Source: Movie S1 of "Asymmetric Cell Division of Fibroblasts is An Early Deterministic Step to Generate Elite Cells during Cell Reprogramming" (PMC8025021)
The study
The authors take fibroblasts from the ears of adult C57BL/6 mice, transduce them with doxycycline-inducible lentiviruses carrying Brn2, Ascl1 and Myt1l (BAM) to convert them directly into induced neuronal (iN) cells, and study how cell division in the first days relates to conversion.

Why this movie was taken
It is part of the functional characterisation of the cells late in culture. BAM-transduced cells were kept for 6 weeks, loaded for 1 h with the calcium indicator Fluo-4 AM (green, brighter when intracellular calcium rises) and filmed live by widefield fluorescence with a 10X objective on a 37 °C heating plate. The culture contains iN cells and non-reprogrammed fibroblasts; nothing in the frames labels which is which. Single panel, one channel. The methods give acquisition at 7.4 frames per second; whether the file keeps that rate is unsure, and some frames are duplicates. No clock or scale bar is visible in the frames supplied.

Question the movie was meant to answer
Does the Fluo-4 signal change over time in cells of this culture, and if so, in which cells and how?

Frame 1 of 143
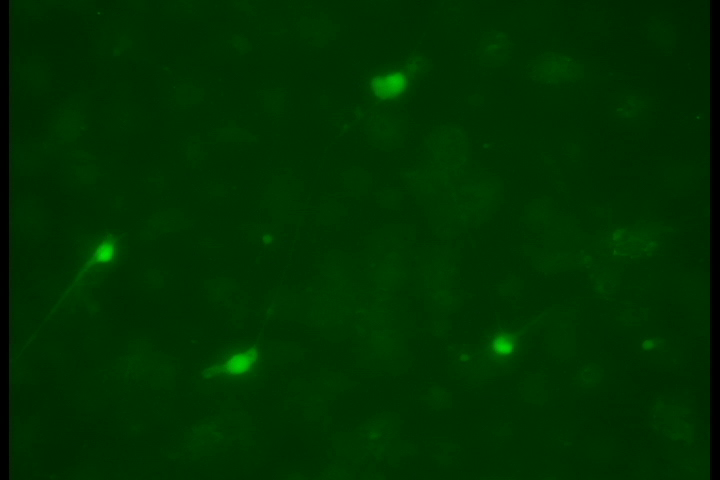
Six weeks after BAM transduction, this culture mixes cells pushed toward a neuronal identity with fibroblasts that did not convert, and Fluo-4 now reports calcium in both. Esterases inside living cells cleave the AM ester and trap the dye. In neurons generally, depolarisation opens voltage-gated calcium channels, so cytosolic calcium jumps quickly and then falls as pumps and exchangers clear it. Fibroblasts can also signal with calcium, typically through slower release from internal stores. The recording therefore asks whether any cell shows transients, and whether their timing and the cell's shape fit neuronal excitability.

At the start, four compact, strongly fluorescent cell bodies or small clusters stand out. One sends a long, thin process away from its soma, another has a short, thick process on one side and a fine neurite running toward the two-lobed body above, which may be two touching cells, and the rounded cell in the close-up extends a faint neurite. These are probably iN cells, judged by shape alone. The dim, spread cells around them are probably fibroblasts, some with granular dye that may sit in organelles. Brightness here does not yet mean activity: Fluo-4 is non-ratiometric, and thick, well-loaded somata look bright at resting calcium.

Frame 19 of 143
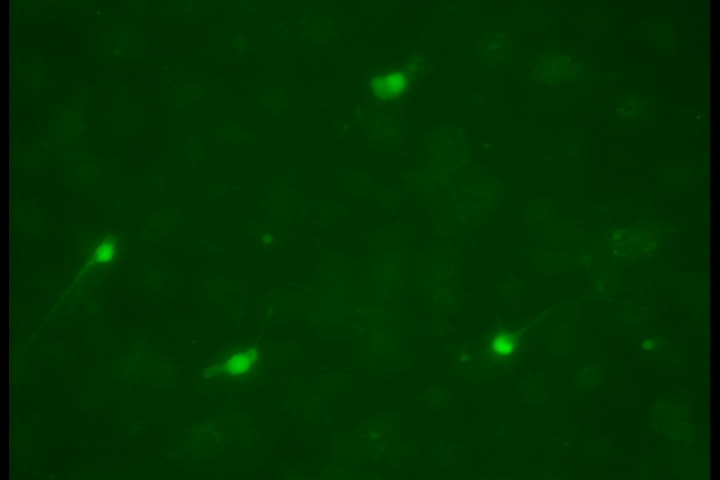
The rounded, neurite-bearing cell raises its cytosolic calcium, the largest transient so far in this culture. Its Fluo-4 signal sags through frame 10, then soma and neurite start up together at frame 11. The neurite is near its maximum by 12 to 13 and can be followed much farther, whereas the soma keeps climbing until about 17 to 19, roughly 50% above its low. A thin neurite probably balances entry against extrusion quickly while the bulky soma is still filling, so calcium entry seems to be sustained for about a second rather than being one brief pulse. Depolarisation opening voltage-gated channels, probably with repeated spikes, fits this, though store release cannot be excluded without voltage recording or channel block.

It is not alone. The dimmer lobe of the two-lobed body rises even earlier, from frame 7 to about 10, then decays. The cell with the long process brightens twice, near frames 5 to 6 and at 13, along its process and modestly in its soma. The short-process cell shows small, very brief rises near 5, 9 and 16, in its thick process and in a bead on its neurite at the same moments. The different timings argue against a lamp or focus change and against a culture-wide wave. The spread, presumed fibroblasts stay flat.

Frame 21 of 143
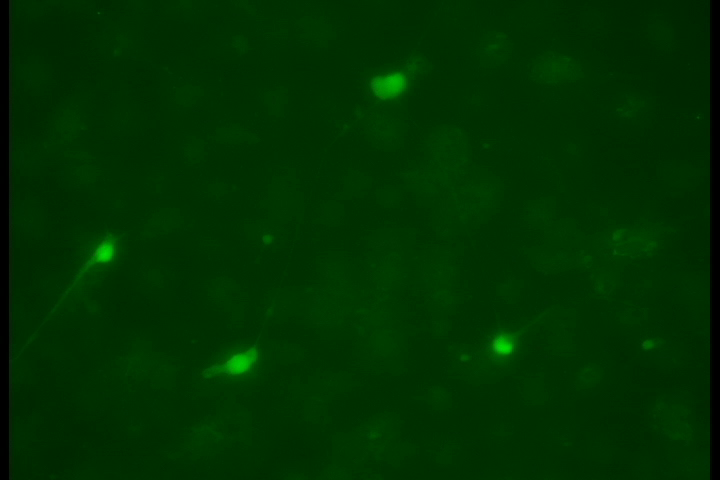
The rounded cell starts to clear its calcium while three other cells begin rises. In the first cell the far neurite fades over frames 20 to 21, although the soma has only just passed its peak. Thin neurites have more membrane per volume, so pumps and exchangers generally lower their calcium sooner than in a soma, though a faint neurite also drops below detection sooner.

The dimmer lobe of the two-lobed body starts up at frame 20, its second rise, and at 21 it nears its neighbour, which does not change. This supports two touching cells with separate calcium levels. At frame 21 the other cell's long process brightens along its visible length, with a smaller rise in its soma, and the short-process cell shows another of its small, brief rises. Near-simultaneous onset could reflect shared synaptic drive or coincidence, and in the previous interval the same cells rose at different times. The rounded cell's decline at the same moment argues against a lamp flicker, and the spread, presumed fibroblasts show no comparable rise.

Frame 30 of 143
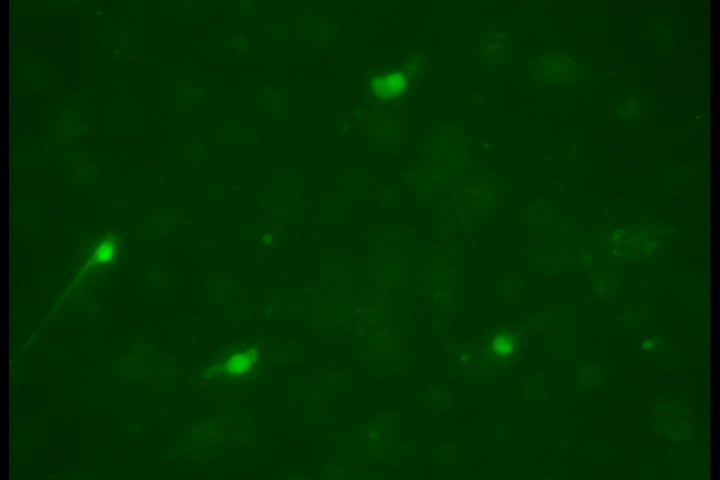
The rounded cell clears most of its calcium, and its soma now follows the neurite down. By frame 30 the soma has returned to its level before the transient and the distal neurite is almost lost in background. The soma had filled over some seven frames and now empties over about ten, while its neurite switched on within about two frames and faded over several. That shape fits a sustained bout of calcium entry followed by extrusion and reuptake, with Fluo-4 itself probably prolonging the tail by buffering calcium, though it does not exclude store release.

The cell with the long process does not simply stay raised: it peaks near 23, falls back by 26 and rises again to a higher peak at 30. The dimmer lobe of the two-lobed body completes a clear transient, peaking at 23 to 25 about a quarter to a half above its low and decaying by 30. Its brighter neighbour falls from frame 25 to 28 and then rises at 30, while the dimmer lobe is still falling, so the two lobes have separate calcium. The short-process cell gives another small, brief rise at 27. The presumed fibroblasts show no transient.

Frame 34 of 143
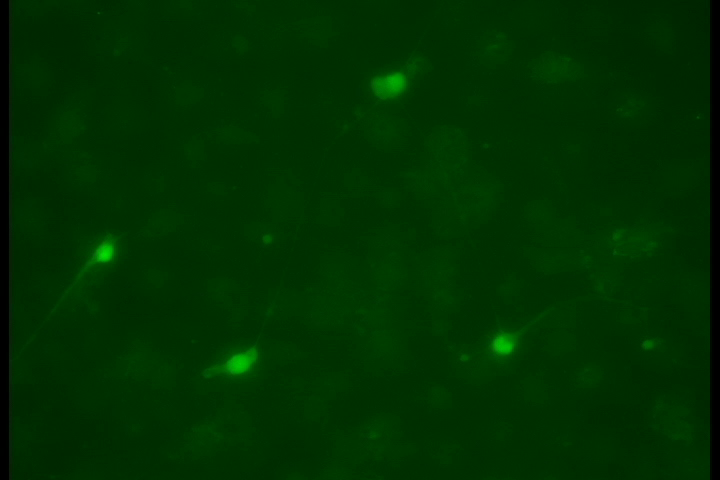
The rounded cell starts a second calcium transient about as soon as it has cleared the first. Its soma and neurite are at their low through frame 32. Both rise at 33, when the neurite is already clear along its curved distal stretch, and the soma climbs further at 34. Onset to onset, the two events are 22 frames apart, or about 2.6 s at 7.4 images per second once duplicated frames are left out. A repeated rise shared by soma and neurite strengthens the case for depolarisation-driven calcium entry, probably spontaneous firing, but two events do not establish a rhythm, and repetitive store release could also recur.

Meanwhile, the cell with the long process loses signal along that process and in its soma, so it is clearing calcium from its frame 30 peak. Both lobes of the two-lobed body are dim or dimming. The rounded cell thus fires without them. The short-process cell shows one small, brief rise at 31, before the rounded cell starts. The presumed fibroblasts show no clear transient.

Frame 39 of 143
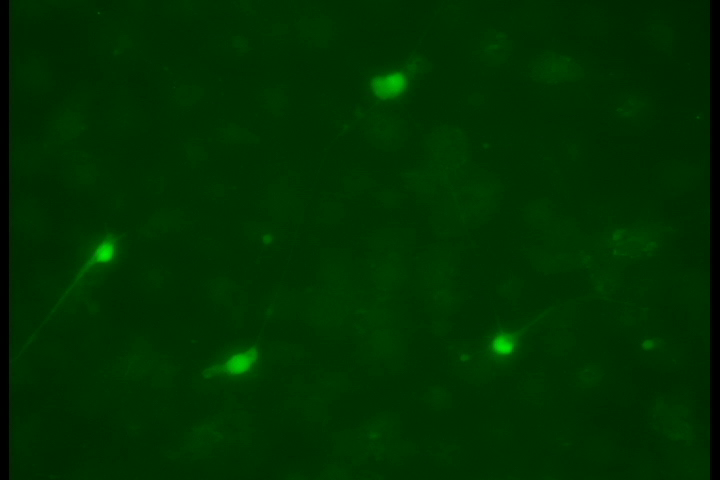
Both lobes of the two-lobed body fire, and then the cell with the long process follows. The brighter lobe jumps first, at frames 35 to 37, one of its largest rises, and the dimmer lobe climbs from 36 to a peak around 37 to 39. The long process stays low through 37 and then brightens along its visible length at 39, with its soma brighter too. At 39 the dimmer lobe looks closer to its neighbour mainly because the neighbour has begun to fall.

The dimmer lobe and the long-process cell thus rise close together again, as near frame 21, but this time the lobe leads by at least two frames. Shared synaptic input remains possible, although no connection between these two is visible. The two lobes rise almost together here, having changed separately before, so they may be coupled at times or may just coincide.

The rounded cell is not yet clearing: its neurite holds its plateau through 39 and its soma is still filling. The short-process cell gives another small, brief rise at 37. The presumed fibroblasts show no clear transient.

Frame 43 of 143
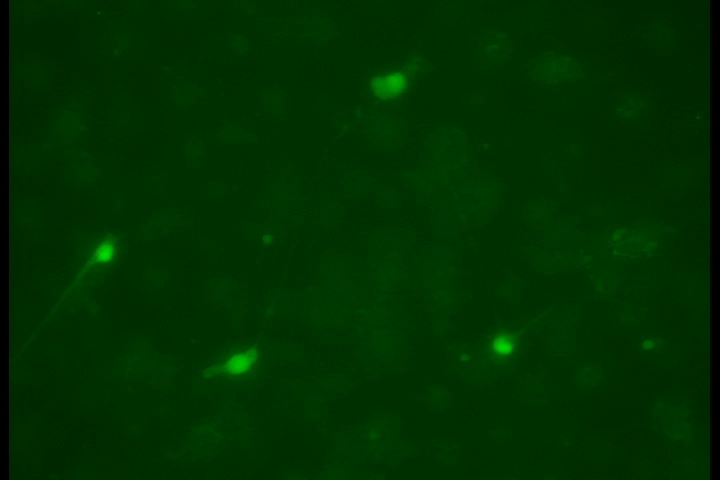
The large-transient cells move into recovery together over these four frames. The rounded cell holds its peak to about frame 40 and then clears its second transient: its neurite falls first, and only a faint stretch near the soma remains by 43, while the soma has lost only part of its rise. This repeats the earlier neurite clearance of the first event, though faint signal in a thin process also drops below detection sooner.

The cell with the long process fades along that process and in its soma, and both lobes of the two-lobed body fall. The preceding rises were therefore transients in each of them, with the long process dimming within one or two frames of its peak, which suggests a brief bout of calcium entry compared with the plateau in the rounded cell.

The short-process cell is the exception: its thick process and neurite bead brighten briefly at 41 to 42. A rise in one cell as the others decline argues against lamp drift or bleaching. The presumed fibroblasts stay steady.

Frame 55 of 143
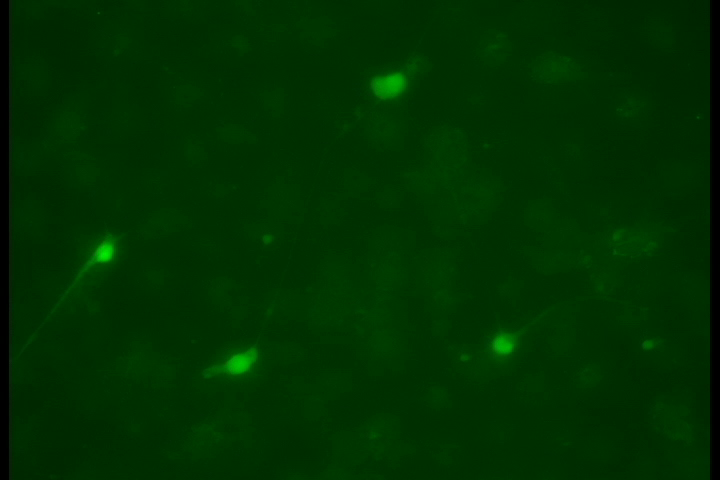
The rounded cell begins a third calcium transient, just after its soma and neurite had sunk to their lowest levels. Its neurite is barely traceable through frame 53, then reappears along its whole distal curve at 55, and the soma rises in the same frame by about a fifth of its signal. This onset comes 22 frames after the second, like the previous gap, or about 2.6 s each at 7.4 images per second without the duplicates. Such regularity suggests repetitive spontaneous firing, though two intervals are few and store oscillations remain possible.

The cell with the long process fires twice: it peaks around 48, falls back by 53, and rises again at 54 to 55. The dimmer lobe of the two-lobed body also rises twice, sharply at 45 and again from 53 onward, and its neighbour shows smaller rises, one of them at 51 while the dimmer lobe falls. The short-process cell has small, brief rises at 48 and 54. Several cells thus start near 54 to 55, but most rises earlier in this interval were not shared, which favours separate rhythms that sometimes coincide. The presumed fibroblasts show no clear transient.

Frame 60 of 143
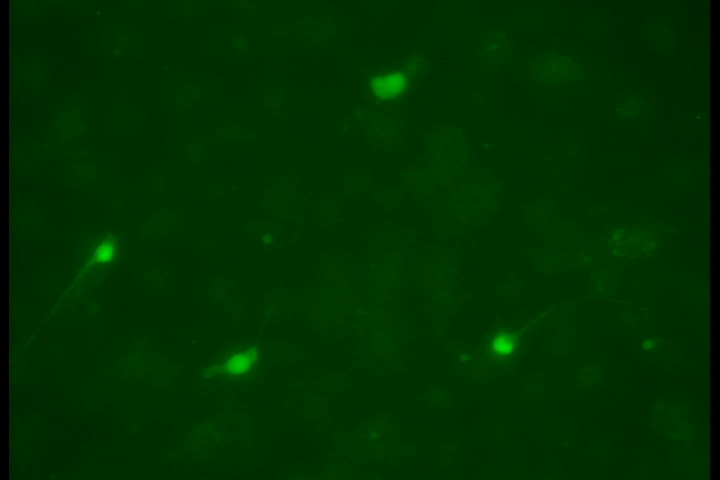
The rounded cell carries its third calcium transient to its peak. Its soma is brighter in each distinct image from frame 55 to 60, while the neurite had reached its plateau by about 56 and then stays there. Soma and neurite started together, so the difference is in filling: a thin neurite has more membrane for its volume and should settle sooner, and in cultured hippocampal neurons depolarisation-evoked calcium also develops faster in dendrites than in the soma (PMC9795003). A plateau held in the neurite while the soma still climbs means calcium keeps entering, probably through a train of spikes. A second process beside the soma shows too; it is the near end of a very fine strand running toward the two-lobed body.

The cell with the long process loses signal along it after frame 55, so it is clearing calcium while the rounded cell fills, which again argues for separate timing. The dimmer lobe of the two-lobed body completes a clear rise of its own, peaking at 58 and then decaying, while its neighbour falls from about 56. The presumed fibroblasts show no clear transient.

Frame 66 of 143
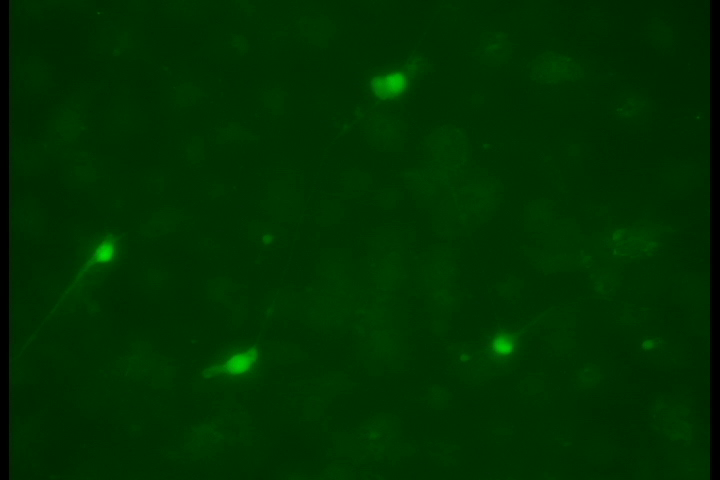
The rounded cell is clearing its third calcium transient, while the cell with the long process has a brief rise of its own. In the rounded cell the soma dims from frame 61, the distal neurite sinks almost into background and the second short process fades with them. This is the third time a plateau in the neurite has given way to a gradual recovery, as expected when a bout of calcium entry ends and extrusion and reuptake take over.

The other cell's long process is faint through 62, brightens at 63 and is already falling by 65, with only a small rise in its soma. Counting the earlier events near 5, 13, 21, 30, 39, 48 and 55, this cell fires every seven or so frames to ten, faster than the rounded cell and with smaller transients, probably from brief spontaneous firing or synaptic input.

The two lobes move in opposite directions: the dimmer one falls throughout while its neighbour rises at 65 to 66, so they hold separate calcium. The short-process cell gives small, brief rises at 61 and 66. The presumed fibroblasts show no clear transient.

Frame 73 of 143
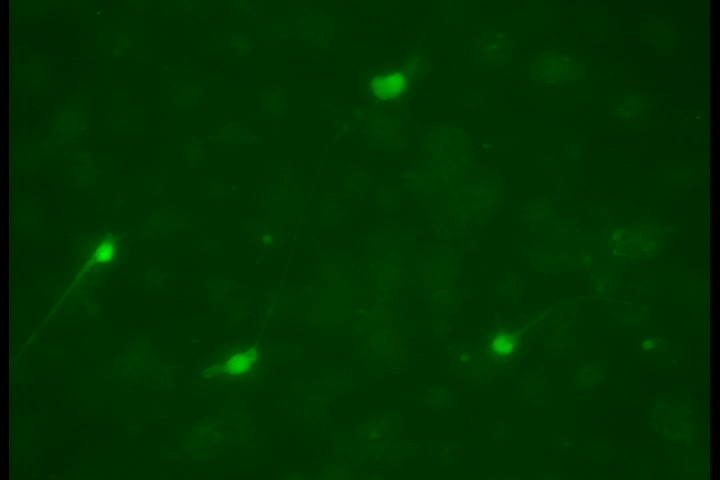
The rounded cell begins a fourth calcium transient at frame 73. Its neurite stays faint through 72, then reappears along its distal curve at 73 with the short process beside the soma, and the soma rises sharply in the same frame. This onset comes 18 frames after the third, so intervals are now 22, 22 and 18 frames, roughly 1.8 to 2.6 s at 7.4 images per second without the duplicates. Recurrent firing is the likely cause, though store oscillations remain possible.

The long-process cell gives a short transient at 68 to 69, is low at 70 to 71, and rises again over 72 to 73. The brighter lobe of the two-lobed body peaks at 68 to 69 and then declines; the dimmer lobe is low until 71 and jumps at 72. The short-process cell gives a small, brief rise at 72. Four cells thus start within about two frames, which reopens shared input, but cells with such frequent events will also align by chance. The fine neurite between the short-process cell and the two-lobed body sharpens at 73 as well, so calcium may be rising along it too. The presumed fibroblasts stay steady.

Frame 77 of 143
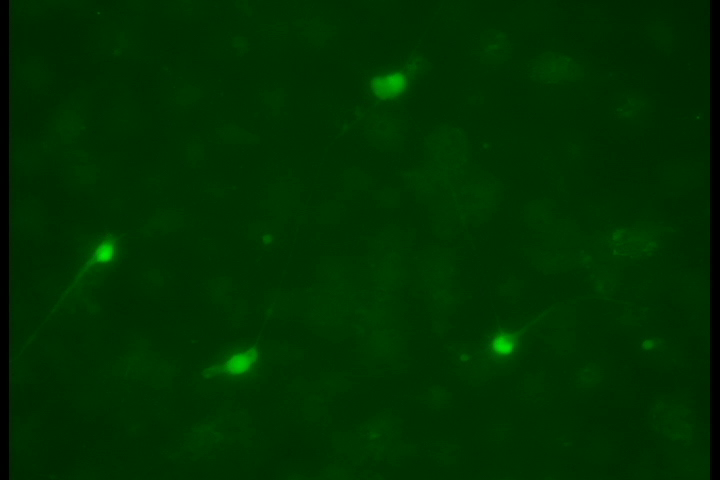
The rounded cell fills during its fourth calcium transient: its neurite and the short process beside the soma hold a plateau through frame 77, and the soma is brighter at 75 and still climbing slowly to 77. This repeats the third event, in which the thin compartment settled within a couple of frames and the soma went on filling, as expected if calcium keeps entering through a series of spikes. Clearance has not clearly begun.

The cell with the long process is already past its peak: the signal falls from 75 along the process and in the soma. The dimmer lobe of the two-lobed body declines over the same frames, and its neighbour falls a little too. The near-common onset at 72 to 73 thus gives way to a sustained event in one cell and brief events in the others, which fits separate bouts of calcium entry but leaves a shared trigger undecided. The short-process cell shows no new rise here, and the presumed fibroblasts show no clear transient.

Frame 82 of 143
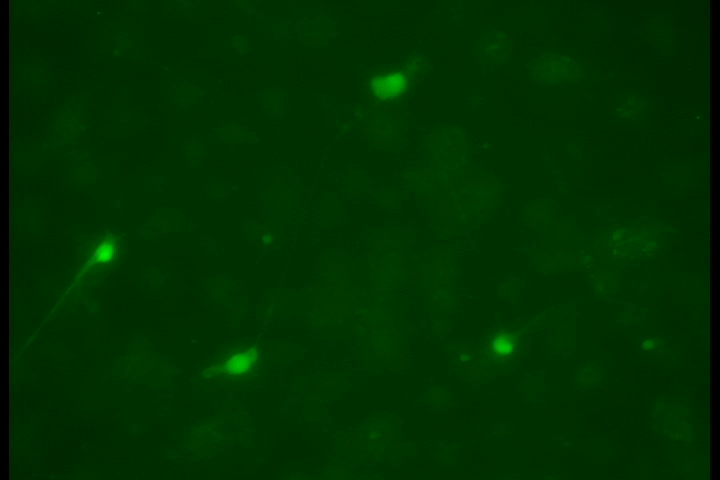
The rounded cell is clearing its fourth calcium transient, while the cell with the long process and the dimmer lobe start further rises. In the rounded cell the distal curve of the neurite is faint at 78 and almost lost by 80, leaving a stretch near the soma, which dims more gradually. The neurite has led the recovery in each event so far, as expected if membrane extrusion acts on a smaller volume, although its weak signal also drops out sooner.

The other cell's process is still low at 78, brighter by 80 and raised through 82, with its soma up modestly. This onset follows the one at 72 by about 8 frames, roughly 0.8 s at 7.4 images per second without the duplicates, in keeping with its fast, variable rhythm. The dimmer lobe of the two-lobed body rises at 81 to 82, one image behind that process, while its neighbour stays flat, so the lobes differ again. The short-process cell gives a small, brief rise at 78. The presumed fibroblasts show no clear transient, and the rounded cell's decline makes a lamp change unlikely.

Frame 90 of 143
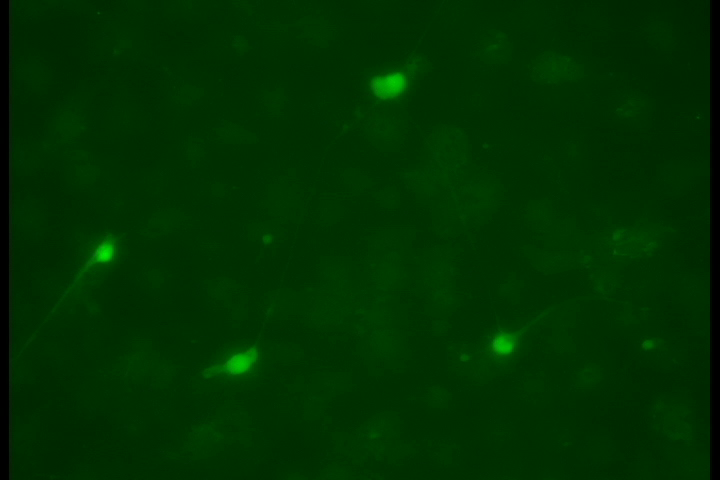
The rounded cell begins a fifth calcium transient. Its soma and neurite are at their low through frame 88, both edge up at 89, and at 90 the neurite reappears along its distal curve while the soma brightens clearly. Onset comes 17 frames after the fourth, roughly 1.9 s at 7.4 images per second without the duplicates, so the intervals stay within a narrow range. At 90 the fine neurite between the short-process cell and the two-lobed body sharpens too, as it did near 73, so its calcium may rise with the rounded cell's.

Both lobes of the two-lobed body fire clearly in this interval. The brighter lobe rises over 83 to 85, dips, and rises again at 89 to 90; the dimmer lobe is low at 85, climbs from 86 and peaks at 89. Their first rises are separate and their last overlap.

The cell with the long process decays through 85 and gives a small rise at 87 to 89. The short-process cell shows a small, brief rise at 83. The presumed fibroblasts show no clear transient.

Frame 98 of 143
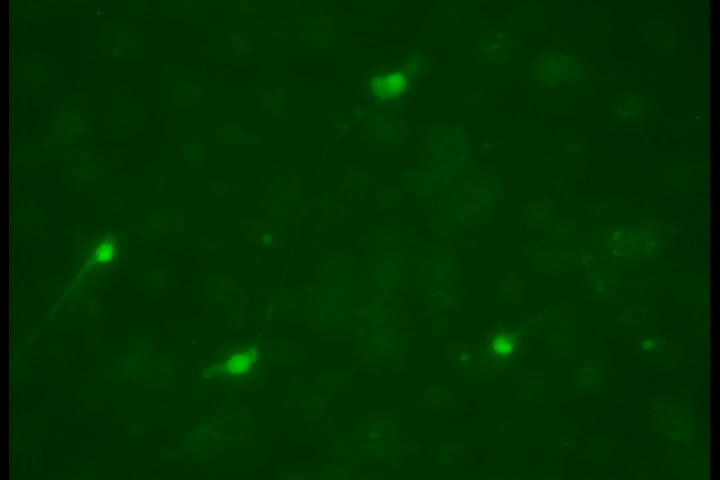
The rounded cell completes a fifth calcium transient and moves into recovery. Its neurite holds along the distal curve through frame 94, with the short process beside the soma also showing, while the soma climbs to a peak at 93. The neurite then retreats from 95 until only a weak stretch near the soma remains at 98. This plateau, about six frames, is shorter than in the first two events, so calcium probably entered for a shorter time. Once more the neurite clears well before the soma, consistent with extrusion acting first on a small volume.

The cell with the long process raises its calcium again, slightly at 93 and clearly at 95, then declines to 98. Over the same frames the dimmer lobe of the two-lobed body decays from its frame 89 peak, and its neighbour dips and shows a small rise at 95 to 96, so these cells again follow separate courses. The short-process cell has a distinct small, brief rise at 93, seen in its thick process and neurite bead together. The presumed fibroblasts show no clear transient.

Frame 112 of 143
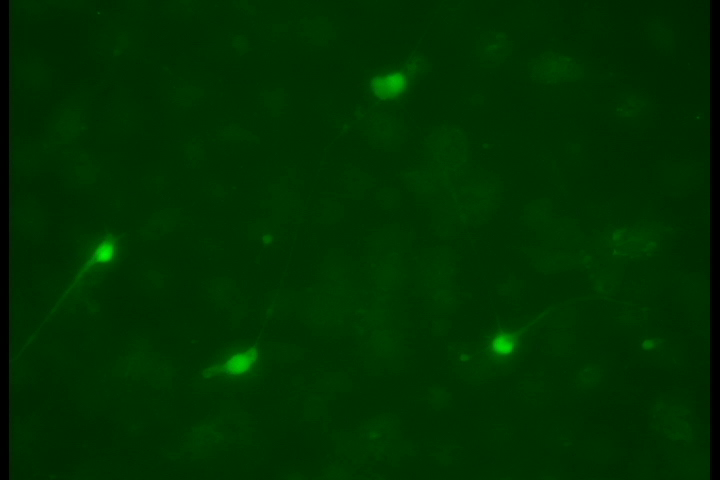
The rounded cell starts a sixth calcium transient after clearing the fifth. Its soma and neurite fade to a low at frame 107, begin to rise at 108 and are clearly up at 109; by 112 the neurite's distal curve and the short process are plain and the soma is still filling. This onset falls about 19 frames after the fifth, within the earlier range of 17 to 22, which favours recurrent firing, although store oscillations remain possible.

The cell with the long process fires twice, a transient peaking at 100 and, after a low at 107 to 108, another rising at 109 together with the rounded cell. Such near-coincidence could be shared input or chance alignment, given their many mismatches. The dimmer lobe of the two-lobed body has a full transient, rising from 101 to a peak at 104 and decaying to 112, while its neighbour rises later, at 107 to 108. That order shows again that the two lobes hold separate calcium. The short-process cell gives small, brief rises at 99, 104 and 109, the last with the rounded cell. The presumed fibroblasts show no clear transient.

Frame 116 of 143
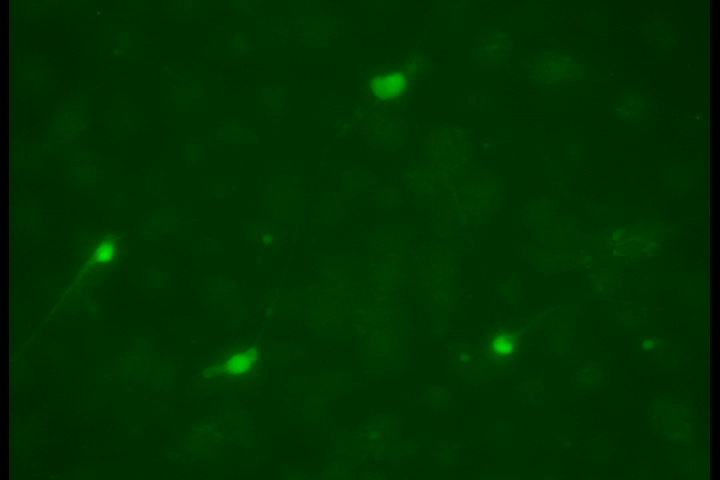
The rounded cell begins clearing its sixth calcium transient, distal neurite first. The curved far stretch is still traceable at frame 113, thins by 115 and is almost lost at 116. The short process beside the soma weakens too, while the soma has come only part of the way down. This order has recurred after each event and fits extrusion across the membrane of a small-volume neurite, although faint signal there also falls below detection sooner.

The cell with the long process clears over the same frames, dimming along that process by 115 to 116 and modestly in its soma. After the near-common rise at 109, the two cells now also decline together, which is compatible with shared input, but their earlier mismatches leave chance alignment just as plausible.

The dimmer lobe of the two-lobed body goes the other way: it starts a new transient at 115, with a step that its neighbour does not share, so a lamp change cannot explain the declines. The short-process cell gives a small rise at 115. The presumed fibroblasts show no clear transient.

